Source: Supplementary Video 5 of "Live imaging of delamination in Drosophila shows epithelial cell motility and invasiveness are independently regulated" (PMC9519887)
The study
Border cells arise in the follicle-cell layer around the germline cells of the egg chamber; in wild type they leave this layer as a group and migrate toward the oocyte. The authors film cultured egg chambers of different genotypes and measure movement of individual cells, front extensions and detachment from the layer.

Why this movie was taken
It shows the mutant shg[PB4354], in which the normal upregulation of shotgun (E-cadherin) in border cells is suppressed, at the stage when wild-type border cells delaminate (judged by oocyte length, 50-70 µm). Top: merge; green marks the border cells (GFP, nuclei appear as dark holes), magenta is presumably the membrane dye FM4-64 in the medium. Bottom: apparently the GFP channel alone, in grey. Anterior is left. Confocal stacks (sections 2.5 µm apart) were taken every 2 min; the clock runs from 0 to 60 min. Whether frames are projections or single slices is not stated; no scale bar.

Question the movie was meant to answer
When shg upregulation is suppressed, how do the border cells behave over this period, in movement within the group, shape of its front, and position relative to the follicle-cell layer?

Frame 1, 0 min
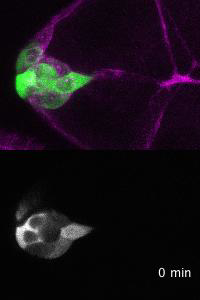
Border cells are about to be tested on how well they can leave their epithelium without the usual rise in E-cadherin. In wild type, the two polar cells at the anterior tip of the egg chamber secrete Unpaired, which activates JAK/STAT in neighbouring follicle cells. These become motile, raise E-cadherin partly through the factor Slbo, surround the polar cells and squeeze between the nurse cells toward the oocyte, which lies posteriorly, outside this view. E-cadherin holds the group together and also grips nurse-cell membranes, giving traction and helping to stabilise the leading extension. In shg[PB4354] this upregulation is suppressed, though basal adhesion probably remains.

At the start, the GFP-positive cells form a compact, rounded group bulging inward from the anterior pole. Its rear is still flush with the egg chamber's outer edge, and FM4-64-stained membranes of the follicle layer join it on both sides, so it has not detached. The front cell is already polarised: it tapers to a point where the boundary between two large nurse cells begins, so front-directed shape does not strictly require upregulated E-cadherin. GFP level differs among cells, which will help in following individuals; the dim centre may hold the polar cells. One frame cannot show whether the extension is stable or the cells are moving.

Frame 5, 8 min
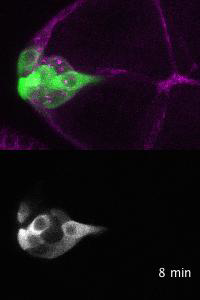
The front border cell is now extending a protrusion between the nurse cells while the body of the group stays behind. Its short point first gains a thin tip by 4 min, then lengthens over the next 4 min into a tapering process with a broadening base, running toward the membrane boundary between two nurse cells. The tip gains close to one nuclear diameter, while the group's rear edge moves only about a fifth as far and the neighbouring follicle cell does not shift, so this is real extension. Actin assembly driven by Rac, downstream of guidance receptors PVR and EGFR, probably powers it, as known from other border-cell work (PMC9556596). Reaching forward therefore does not require the full E-cadherin rise; whether the tip can hold and pull is still open.

Behind it, the cells keep their neighbours, with only small changes in nuclear position and outline, and the rear remains in the follicle layer. FM4-64 puncta become clearer inside several cells, consistent with endocytic uptake of the dye.

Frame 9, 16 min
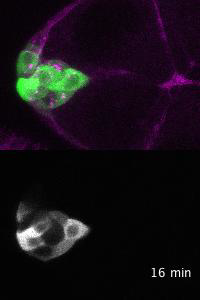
The front border cell is now pulling its extension back. The thin tip shortens a little and roughly holds until 12 min, then withdraws faster, leaving a blunt, triangular front by 16 min. The front cell's nucleus stays in place or edges slightly forward, and the rear of the group remains in the follicle layer, so the extension collapsed toward the body without drawing the group posteriorly. The progressive shortening and wider stub, with the nurse-cell boundary ahead still visible, favour retraction over the tip merely leaving focus.

Probably the tip gripped the nurse-cell membranes too weakly to resist actomyosin contraction. In other border-cell work, E-cadherin-based tension feeds back on Rac to stabilise the front, and suppressed upregulation could weaken that loop. Wild-type extensions also retract, so one cycle is not proof.

Behind the front, nuclear outlines shift among the rear cells, suggesting local movement or focus change, but no clear neighbour exchange.

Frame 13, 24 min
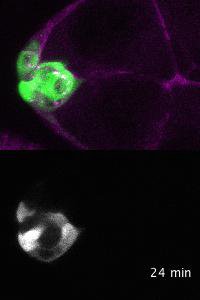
The front border cell now gives up its lead position: the cell body follows the collapsed extension back. It briefly holds a sharp point at 18 min, then shortens quickly between 18 and 22 min, leaving a rounded front. In the merge its nucleus slides rearward by about one nuclear diameter over the dim, probably polar-cell core, mostly between 16 and 22 min, while the group's rear edge hardly moves. In the GFP channel its nucleus and part of its bright cytoplasm leave the front; the two panels probably show different depths. This suggests that the cell slides or rolls across its neighbours, beyond protrusion withdrawal alone, though part of the shift could be the cluster tilting.

A dimmer neighbour comes to occupy more of the front, and by 24 min a faint, short spike has appeared there; its owner is unclear. The group's rear stays in the follicle layer, so the group has rounded up without advancing. Guidance signalling probably still triggers protrusion, but weak E-cadherin anchorage may fail to hold one leader against contraction. Whether leadership passes to another cell remains open.

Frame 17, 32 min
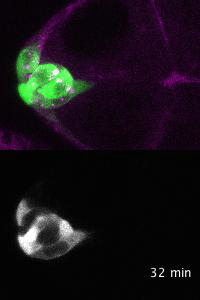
A second border cell has now taken the lead. The faint spike seen at 24 min grows into a slender process by 28-30 min, pointing posteriorly as the first did but lying a little to one side of the visible nurse-cell boundary. By 32 min its base has widened and its tip is slightly shorter. Its GFP is dimmer than the former leader's, and at 32 min the GFP channel shows it continuous with dim cytoplasm along the group's flank. Two nuclei lie in that flank, faintly separate at 26-28 min, so a dim flank cell probably owns the spike, though which one is not settled. The brighter former leader sits beside and behind the process, and its nucleus holds the position to which it retreated.

The cells can therefore still sense direction and rebuild a front, so suppressing E-cadherin upregulation has not blocked protrusion. In wild type, a leading cell's E-cadherin-linked tension helps restrain protrusion by its neighbours and keep the front stable. Weaker coupling could favour this handover, although wild-type leaders also change. The rear remains in the follicle layer, so the new extension has not yet pulled the group free.

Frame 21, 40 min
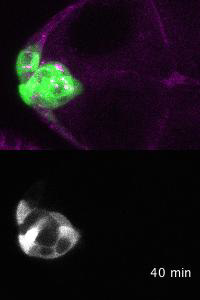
The second leader fails as the first did: its extension collapses without drawing the group forward. The process is still long at 34 min, thins and fades at 36 min, then shortens to a stub by 38 min and a blunt cone by 40 min. The rear stays in the follicle layer throughout. Weak E-cadherin grip on nurse-cell membranes, with contraction winning over adhesion, could explain this, but this movie does not measure force. Two retractions do not by themselves show a defect: in the study's wild-type companion movie, extensions also shorten and regrow, and another cell takes the lead, before the group leaves. There, however, some extension remains each time, whereas here almost none does.

As the front collapses, bright cytoplasm beside the process fills the space toward the tip. The former leader's nucleus comes to lie nearer the front because the front has shrunk back toward it; the nucleus itself barely moves. Its cell is thus placed at the front again without having advanced. The two flank nuclei are now clearly divided by a cell border, so the dim flank holds two cells.

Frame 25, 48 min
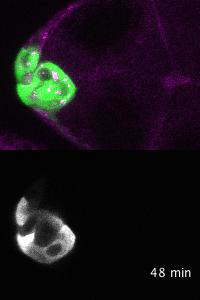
The group has lost its long extension and its edge stays rounded, although one cell is working its way back to the front. The remaining cone is gone by 42 min. The front cell makes only a tiny point at 46 min, which is blunt again by 48 min, so no third lasting extension has formed. Guidance signalling may still trigger brief protrusions, but this lull could also be a normal pause.

The cells are still moving within the group. The brighter cell filling the front is probably the original leader, because its nucleus can be followed from its first retreat; between 44 and 48 min that nucleus moves forward by about half its diameter while the outer edge hardly advances. The flank nucleus nearest the front shifts slightly the other way, rearward, and the one behind it fades by 46 min, having moved or left focus. At the rear, the brightest cell shortens its strip of cytoplasm along the dim, probably polar-cell core.

The rear still sits in the follicle layer. The cells thus remain motile, but their movements do not add up to forward displacement, perhaps because weak E-cadherin adhesion gives too little traction.

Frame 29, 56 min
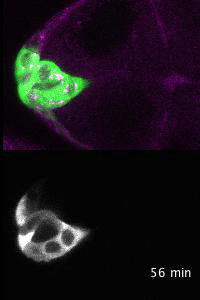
The front border cell is making a third attempt to lead, so the lull at 48 min was a pause. A thin tip appears by 50 min, lengthens posteriorly beside the visible nurse-cell boundary and is longest at 54 min; by 56 min it is slightly shorter on a much broader, tapering base. The process is continuous with the bright cell that filled the front, probably the original leader trying again. In the merge that cell's nucleus keeps moving forward, by more than half its diameter since 48 min, and now lies within the tapering base, regaining nearly all the ground lost in its first retreat. The cell body is therefore following the protrusion, though the nucleus's sudden clarity in the GFP channel partly reflects focus.

Cytoplasm arching over the dim core spreads at 50-52 min, then thins, which could be the front cell drawing itself forward or a focus change. Flank nuclei reappear, suggesting the earlier fading was mostly focus.

The rear remains in the follicle layer. Guidance and protrusive machinery therefore keep restarting without the full E-cadherin rise, but one cell's advance has not become detachment. Whether this front holds is unresolved.

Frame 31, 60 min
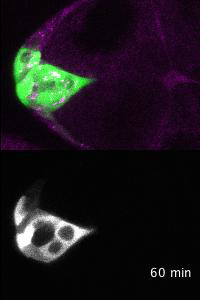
The front border cell strengthens its third extension, but the group ends the hour still undetached. A faint filament shoots ahead beside the nurse-cell boundary by 58 min. By 60 min its farthest part has faded or withdrawn, leaving a brighter, thicker process on a broad base, as if cytoplasm were filling behind the exploratory tip. The lead nucleus rounds up but gains almost no ground on the group's rear, so its advance has stalled.

Behind it, cells keep rearranging: the second nucleus edges toward the leader, and the brightest rear cell spreads along the dim, probably polar-cell core, which narrows slightly. Brighter cytoplasm arches over the core, though focus may contribute.

The rear remains in the follicle layer. Over the hour, the cells protruded and shuffled repeatedly without group displacement. This fits a need for the E-cadherin rise in stabilising a front and converting motility into delamination, but the hour alone cannot show it: the wild-type companion group also stays attached through its first hour and frees its rear only at about 95-105 min on its own clock, after a long extension has persisted. Later detachment of this group remains possible.

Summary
Anterior polar cells normally recruit neighbouring follicle cells by JAK/STAT signalling. The border cells then raise E-cadherin, surround the polar cells and leave the epithelium between nurse cells; E-cadherin is needed in both border and nurse cells (PMC5382290). In this shg[PB4354] group, the front cell began tapered (0 min) and sent a process between nurse cells by 8 min. It withdrew to a blunt front by 16 min and a rounded one by 22 min, as the leader's nucleus slid back about one nuclear diameter. A second process, seemingly from a dimmer flank cell, grew by 28-30 min and collapsed by 40 min. The edge stayed rounded until 48 min, but from 44 min the bright cell, probably the original leader, moved forward again; it extended a third process from 50 min, still present at 60 min. The group's rear never left the follicle layer. Protrusion and motility therefore persist, while the first two fronts did not last; weak E-cadherin traction is a probable cause, though force was not measured.

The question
With shg upregulation suppressed, the border cells keep moving within the group, its front alternates between pointed and rounded, and the group remains in the follicle layer. Position is clear for this hour: the rear stays in the layer at 0, 16, 32, 48 and 60 min. Front shape is also clear: extended at 0, 8, 28-32 and 54-60 min, blunt or rounded at 16, 22 and 40-48 min. Movement within the group is answered mostly by one nucleus, which retreats and returns by about its own diameter; focus changes prevent full tracking of the rest.

The wild-type companion movie limits the inference. That group also retracts, changes leader and stays attached for its first hour, leaving only at about 95-105 min. The clearer contrast is in the front: the wild-type group kept some extension throughout that hour and its longest was nearly twice the mutant's, if magnification is equal, whereas the mutant lost its extension almost completely twice. The slbo-mutant companion shows no comparable front extension, and restoring E-cadherin in slbo-mutant cells gives front extensions without detachment within the hour. Adhesion thus supports extension but is not sufficient there for leaving. One egg chamber per movie cannot separate delay from permanent failure or prove cause.

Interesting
Extensions peak near 8, 30 and 54-58 min, in the same direction, beside the visible nurse-cell boundary. This could reflect a protrusion-contraction cycle of roughly 20-25 min, with direction remembered by guidance cues or tissue geometry. Repetition is clear; periodicity is tentative with three events. Longer movies with Rac and myosin reporters, in wild type and mutant, would test it.

The original leader probably leads twice. It may hold a polarised state or better contact while another cell takes over, or simply stay nearest the front. Labelling single cells and photo-activating Rac in them would test this.

GFP strengthens by more than half across the group in both panels, and at least doubles in a neighbouring cell still lying in the layer, while background stays flat. Border-cell fate or the driver may be maturing while detachment fails, and that neighbour may be a recruit left outside. Brightening is clear; its cause is not, because depth may contribute and GFP also rises in the slbo-mutant companion. Quantified full stacks with Slbo or STAT reporters would help.

FM4-64 puncta are present within the first minutes and brighten over the hour. Endocytosis is likely; whether it recycles E-cadherin or guidance receptors is speculation. Tagged E-cadherin with Rab5 or Rab11 markers, plus blocked endocytosis, would test this.

